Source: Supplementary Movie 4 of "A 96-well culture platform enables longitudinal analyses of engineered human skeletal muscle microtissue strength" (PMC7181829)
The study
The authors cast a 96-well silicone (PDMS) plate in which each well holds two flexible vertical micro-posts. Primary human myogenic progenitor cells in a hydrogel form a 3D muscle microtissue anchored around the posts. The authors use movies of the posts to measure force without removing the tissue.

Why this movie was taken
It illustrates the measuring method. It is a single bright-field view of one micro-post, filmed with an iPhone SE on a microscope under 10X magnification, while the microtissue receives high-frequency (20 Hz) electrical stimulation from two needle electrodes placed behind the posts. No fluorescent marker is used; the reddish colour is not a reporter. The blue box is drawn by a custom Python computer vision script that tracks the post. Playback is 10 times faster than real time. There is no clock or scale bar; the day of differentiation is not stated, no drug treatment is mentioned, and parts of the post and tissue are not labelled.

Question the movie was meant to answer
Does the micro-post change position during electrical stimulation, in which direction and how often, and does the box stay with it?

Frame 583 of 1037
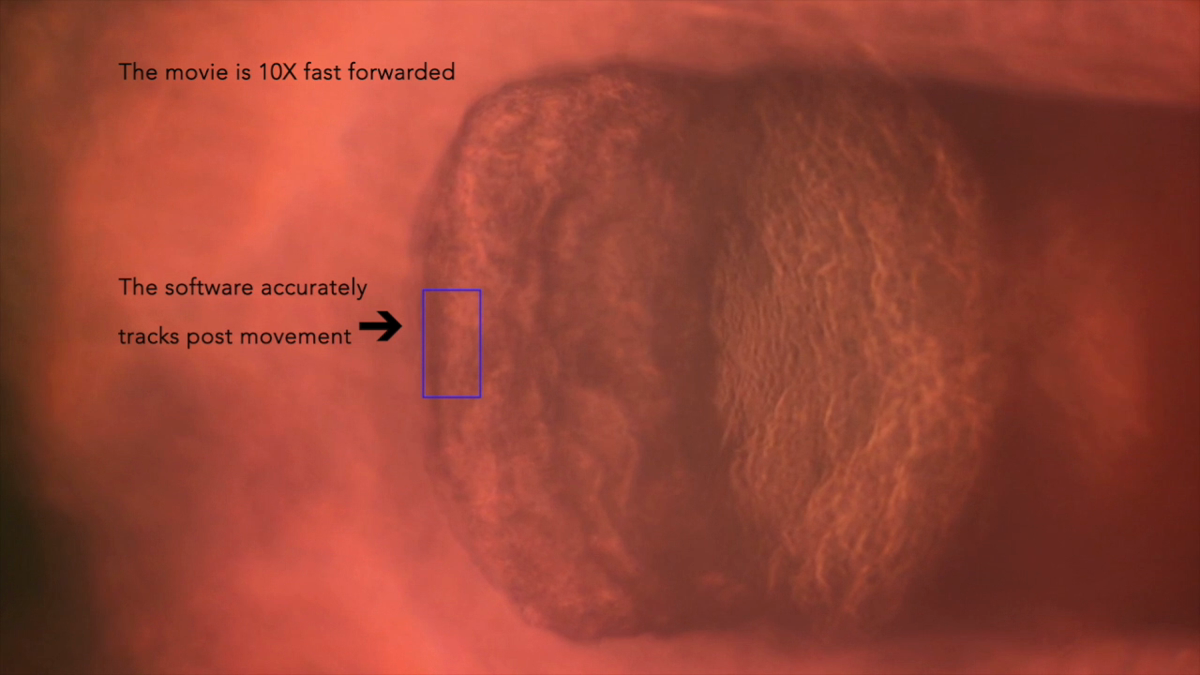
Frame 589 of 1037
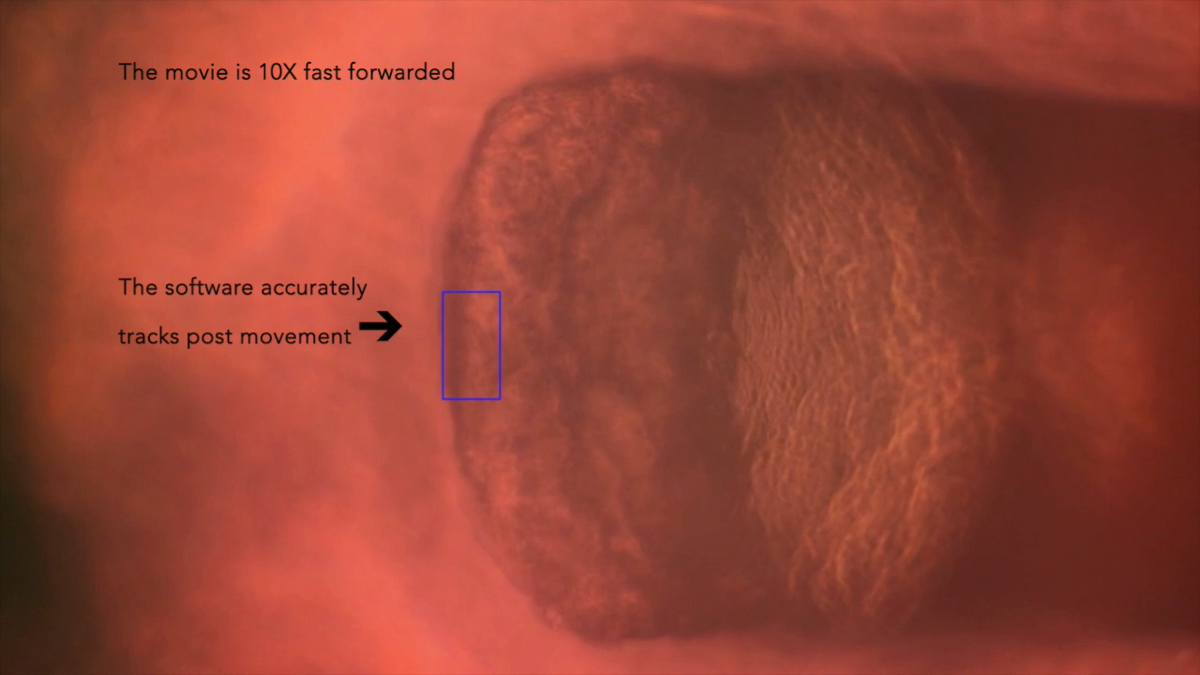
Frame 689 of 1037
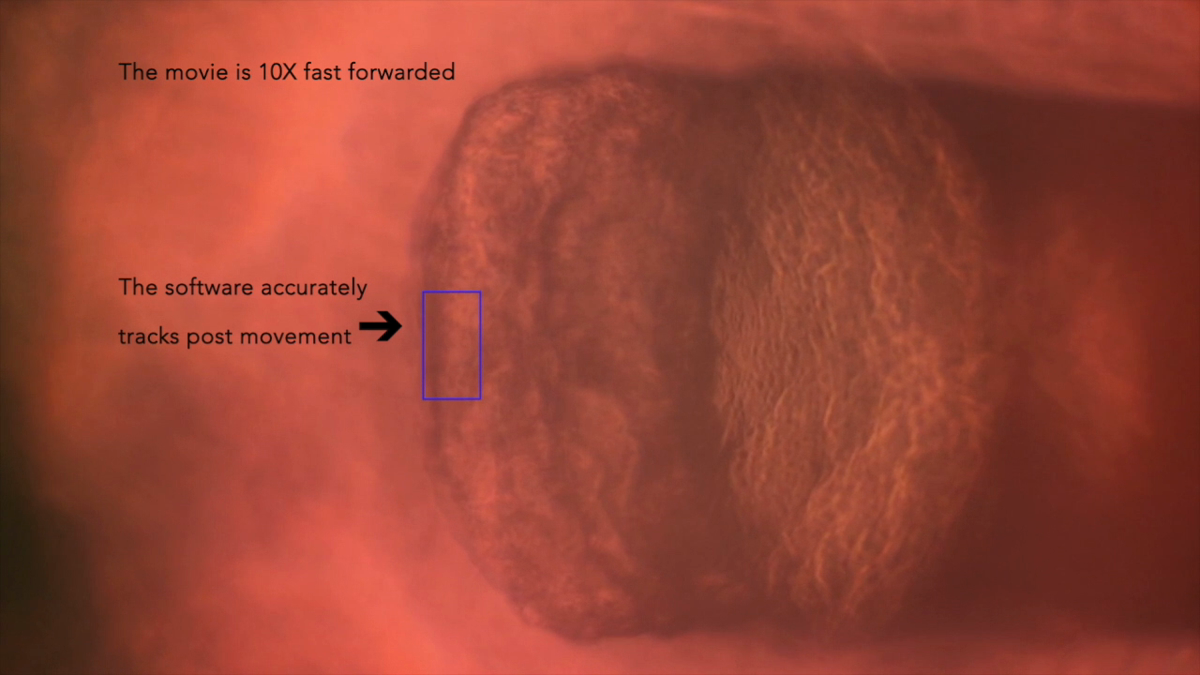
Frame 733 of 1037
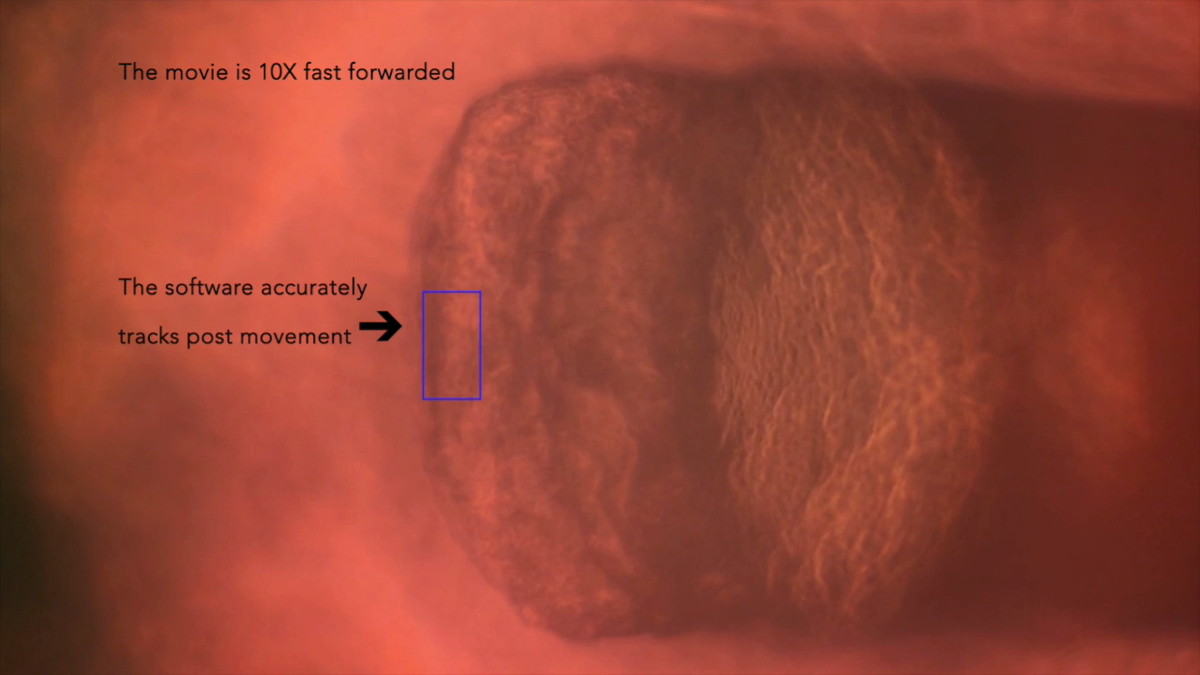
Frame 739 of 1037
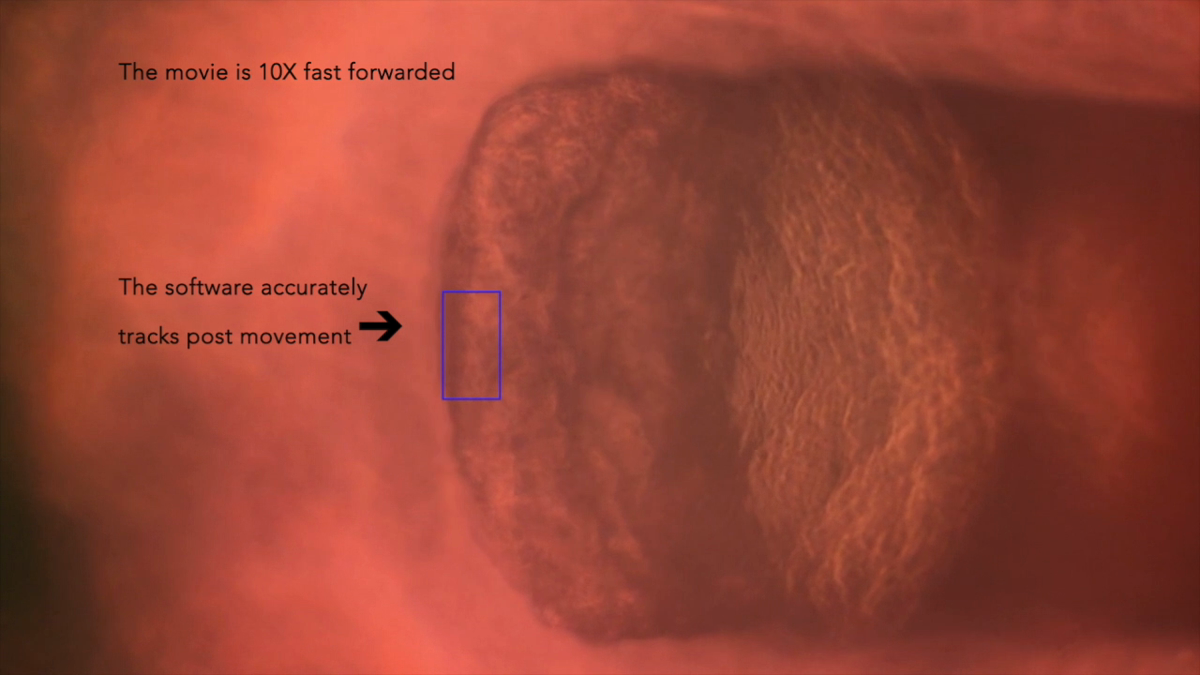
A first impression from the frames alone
Small pulls are clustered in time: late after a strong pull and usually just before the next. The four small pulls peak near frames 568, 725, 861 and 903. Three peak about 14, 9 and 10 frames before a strong onset, which suggests a link to stimulation, such as a test pulse, switching transient or electrode handling. Counted the other way, the first small pull after each strong peak comes about 95, 90 and then 78 frames later, which also fits a post-contraction spontaneous event in myotubes with shortening delay. The two readings make different predictions, and the movie cannot decide. Spontaneous contraction is known in cultured myotubes, but its cause here is inferred.

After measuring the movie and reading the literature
Small muscle twitches between strong stimulated pulls
In one lab-grown human muscle, six small twitch-like pulls of similar size appeared in the rests between and after five strong electrically driven pulls, including two after the last strong pull, but whether the muscle or the stimulator caused them is untested.

What cannot be settled comes first: there is no stimulator trace, blocker, empty post or long unstimulated rest, so the cause of these small pulls is untested.

The pulls themselves are clear. A muscle microtissue pulls its post hard during each 20 Hz train, then relaxes. Four weak pulls interrupt the rests, starting at frames 559, 717, 853 and 895. Each lifts the post 4.6-4.9 px above its fitted relaxation curve (scatter 0.02-0.06 px), about a twelfth of a strong pull, with nearly the same rise. Two halves of the post face agree and the background stays still.

Another movie extends the view. The control panel of Movie S11 is the same recording, edited differently. It continues after the fifth strong pull and shows two more small pulls, with no strong pull before it ends. So 2 of 6 small pulls have no following train in view, though the second is followed for only six frames. 'Usually just before the next' holds for 3 of 4 in Movie S4 and 3 of 6 overall.

Timing points both ways. First pulls follow the strong peak by 84 (a faint event), 86, 82 and 70 frames, tighter (SD 7) than their lead to the next train (SD 19.5). But the last pull in each rest leads the next train by 25, 23, 17 and 18 frames (SD 3.9), tighter than its delay after the previous one (SD 14.1). The stimulator reading therefore keeps real weight. In Movie S2, two mechanical steps per cycle suggest that single voltage edges may evoke a twitch.

Other tissues do not repeat it. Cerivastatin (0 of 5 rests) and S12 control (0 of 4) are smooth, while four injected pulls of this size were all recovered. Three other tissues stay below 2%; S5 Day 7 is too noisy. This argues against a constant effect of the protocol, but not against different handling in this one session. The small pulls are also weaker than a normal evoked response: the tetanus starts faster than their sum predicts (inferred clock), and published myobundles have a tetanus-to-twitch ratio of 3.5. Partial recruitment is the simplest inference.

I favour spontaneous contraction of this one tissue at about 65%, with a stimulator transient at about 28%. The paper reports spontaneous contraction on Days 10-12 but not, in passages read, between trains. Fig. 3d shows no such bumps; Fig. 5 and Supplementary Figs 6 and 7 hold no time trace of this film. What is left as new is the timing in one tissue. Movie S4's '10X' label is not reliable real time.

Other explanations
1. Stimulator switching transient or test pulse (about 28%).
- For: last pull in each rest leads the next train by 17-25 frames, SD 3.9. In S2 each cycle has two steps 12 frames apart, matching the 20% duty cycle, so a single voltage edge may evoke a twitch. Near-identical size also suits one fixed pulse.
- Against: the frame-853 pull leads by 60 frames; two pulls follow the last train in view; two cleanly tracked tissues show none. The tetanus starts faster (8.0 then 11.2 px per step) than summed small pulls predict (1.6-1.9 then 4.3-5.8 at 0.033-0.05 s per frame), so a full-strength pulse is unlikely; a weaker one is not excluded.

2. Operator starts the next train on seeing a twitch (about 3%; untested). Would explain the tight lead with a spontaneous cause.

3. Mechanical disturbance or stage motion (about 3%). Background still, constant shape. No empty-post film exists.

4. Tracker artefact or splice (under 1%). Independent tracking and a second edit of the footage both show it.

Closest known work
Nearest: PMC7181829 (source; opened). Same: spontaneous contraction of this kind of tissue, Days 10-12. Left as new: small pulls in the rests of a 20 Hz protocol, in one Day 14 vehicle-control tissue, with their timing.
PMC4337710 (human myobundles; opened by passages). Same: spontaneous twitching in engineered human muscle, rarely seen beyond 2 weeks; tetanus-to-twitch ratio 3.5. Differs: nothing on timing after trains in the passages read; pulls here are about 1/12 of tetanus.
PMC5760720 (hPSC bundles; opened by passages). Same: spontaneous contraction after 10-14 days. Differs: not timed to trains.
PMC3052176 (abstract only): drug-induced myotonia in rat muscle; a lead, not a test.

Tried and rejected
- Small-ROI phase correlation locked on static background (a check small ROIs; S11). Rejected because it missed the strong pulls; template matching finds them.
- Small pull as a full single-pulse twitch summing to the tetanus: plateau over-predicted (69-103 px against about 55), initial rise under-predicted.
- Movie S1 as a timing control: too noisy.
- Timing as a decider: first pulls favour the previous train (SD 7.2 against 19.5), last pulls favour the next (SD 14.1 against 3.9). With four rests it does not settle the cause.
- '10X' taken literally conflicts with Fig. 3d and S11, so intervals stay in frames.
- S4-to-S11 alignment is approximate (rms 2.8 px).
- Five literature searches found no direct match, and a check none either; weak negative.

